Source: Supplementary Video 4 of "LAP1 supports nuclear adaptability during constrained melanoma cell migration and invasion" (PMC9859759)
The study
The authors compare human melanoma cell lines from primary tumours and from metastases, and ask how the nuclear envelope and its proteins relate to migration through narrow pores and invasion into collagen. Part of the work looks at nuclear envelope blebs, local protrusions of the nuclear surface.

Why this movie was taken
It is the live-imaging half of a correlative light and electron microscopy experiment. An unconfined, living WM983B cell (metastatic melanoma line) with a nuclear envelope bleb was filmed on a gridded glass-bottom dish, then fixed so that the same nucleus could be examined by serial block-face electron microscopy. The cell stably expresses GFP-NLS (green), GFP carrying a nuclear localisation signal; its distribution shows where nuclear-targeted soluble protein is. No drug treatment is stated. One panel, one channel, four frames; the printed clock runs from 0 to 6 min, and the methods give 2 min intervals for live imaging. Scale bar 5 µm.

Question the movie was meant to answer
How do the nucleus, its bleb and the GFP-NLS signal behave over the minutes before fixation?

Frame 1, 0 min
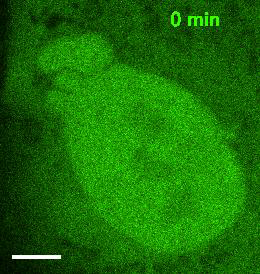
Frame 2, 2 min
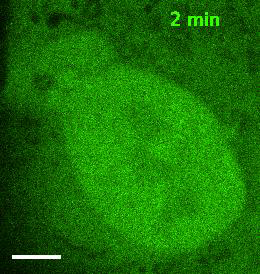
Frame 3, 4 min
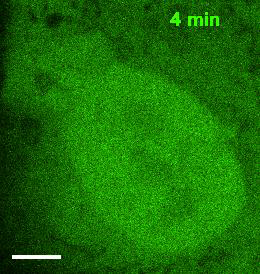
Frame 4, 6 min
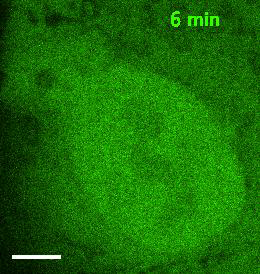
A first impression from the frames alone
The bleb empties first and the main nucleus follows later, so the bleb behaves as a semi-separate compartment. Seen: at 0 min the bleb and the main nucleus hold similar GFP-NLS. By 2 min the bleb has lost about half of its excess over the cytoplasm, while the main body has dimmed only slightly and only beside the bleb. The whole main body dims by 4 min. Known: free GFP crosses a nucleus in seconds, so a wide-open junction should let both drain together. Inference: passage through the bleb's base is restricted by a neck, by packed chromatin or by internal membrane. The restriction could predate the rupture or form in response to it. A simpler alternative is that the rupture came only seconds before the 2 min frame, when the small bleb had drained and the large reservoir had not.

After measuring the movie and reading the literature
A nuclear bleb empties before its nucleus
In 2 of the 4 nuclear ruptures examined, in two melanoma cells, a bulge on the nucleus lost its fluorescent protein before the rest of the nucleus; in the filmed cell, electron micrographs show lifted membrane open to the cytoplasm, but whether anything slows flow between bulge and nucleus is untested.

A bleb on this melanoma nucleus loses its GFP-NLS before the nuclear body does. That is seen in 1 of 1 rupture here and 1 of 3 inspected in Video 6: 2 of 4 ruptures, two cells. Whether passage through the base is restricted is untested: it needs fast filming or bleb photobleaching, and neither exists here.

At 2 min the bleb keeps 53% of its excess over cytoplasm and the body 94%; at 6 min 28% and 70%. Early loss in the body lies near the bleb. Drift and saturation are negligible and neighbouring cytoplasm brightens, so protein leaks out.

The reader's request to trace the base in electron micrographs could be met for this cell. Video 3 is the same nucleus. The 0 min bleb outline covers a pale, cytoplasm-like space beneath arched membrane, open on one side, and a round lobe of nuclear density joined to the nucleus by a neck about 1.8 um wide by eye. So the base was not sealed at fixation. A thin line between pale space and lobe may be lamina; that is inference. One measurement argues against it as the barrier: the lobe's position drained as fully as the rest of the bleb.

The simpler alternative, late rupture, is at least part of the answer: the better model fits place rupture 10-30 s before the 2 min frame. Timing alone does not obviously explain a step lasting to 6 min, and the fitted exchange is 2.6-14 times slower than a free opening would give. But nuclear volume, diffusion and display offset are assumed or unknown, and resealing or re-import would look similar. The body almost stops losing signal after 4 min. I put structural restriction and timing alone at 0.4 each.

In Video 6, frames 421-422 repeat the effect (bleb -36%, body -16%). Frames 10-11 do not (-58%, -53%), and frames 67-68 look bleb-first by eye but measure equal (-23%, -21%). Bleb-first draining is therefore not general at 2 min sampling.

The source paper, the nearest work opened, states that membranes peel from the bleb's lamina with GFP leakage and prints these frames beside the EM. A referee and the authors discussed membrane-only blebs. The order of draining was not found in the parts read, nor in search results, though the likeliest earlier paper was not found or read. What is left as new is small: a measured order in two ruptures and one live-to-EM overlay.

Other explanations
1. Late rupture and small volume only, with re-import into the body keeping a later step: 0.4. For: far body unchanged at 2 min, gradient beside the bleb, fitted timing; ruptures in Video 6 where bleb site and body fall together. Against: step persists at 4 and 6 min; a steady leak could still maintain it. 2. Resealing or a repair plug after rupture: 0.15. For: body loss nearly stops from 4 to 6 min (-0.9); the paper gives average repair of 10 min. Against: membrane still open in EM (Fig. 2f arrow). 3. Base sealed by membrane: under 0.05 at fixation; a folded septum exists but so does a neck of about 1.8 um. A narrower base at 0 min, followed by chromatin entry, is not excluded and counts within structural restriction. 4. Focus, drift or bleaching: under 0.05; drift 0.05 px or less, unequal loss, brighter cytoplasm, bleb outline kept in EM.

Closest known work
Nearest opened: PMC9859759 (source): same cell, leak and peeled membrane shown; what is left is the measured order of draining and the overlay of the live bleb on its EM. PMC13761373 (opened at search passages only): NLS-GFP in blebs that rupture repeatedly; passages found treat persistence and plasticity, not bleb-versus-body draining. Abstract or opening only, not opened: PMC12669966 (NLS-GFP rupture and lamin B1 loss in blebs), PMC7028370 (membranes pried off lamina before rupture, starfish oocytes), PMC12933115 (envelope fragility in metastatic melanoma). Hatch and Hetzer 2016, cited in the peer review, is a likely earlier source that my searches did not return and I did not read; priority is therefore untested.

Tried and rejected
Drift, saturation, repeated frames: rejected. Bleb retraction or focus loss: rejected by EM overlay. Sealed base: rejected at fixation. Went against my reading: the bleb's right part, nuclear lobe in EM, drained like the rest; side lobes ended below the adjoining body; the gradient persists at 4 and 6 min so cannot date the rupture; Video 6 frames 10-11 and, as measured, 67-68 show no bleb-first loss, and bleb brightness there had already slid from 102 to 62 over frames 60-67 with the body steady. In Video 6 the bleb/body ratio varies 0.67-0.93 outside rupture; 0.53 at frame 422 lies below that range, but ratios of 0.55 and 0.40 at frames 428-429 do too, without a drop in the body; I attribute those to the cytoplasm ROI being overrun by the moving nucleus (cytoplasm reading 94-100). Automatic bleb segmentation failed; hand-bounded ROIs were used instead.

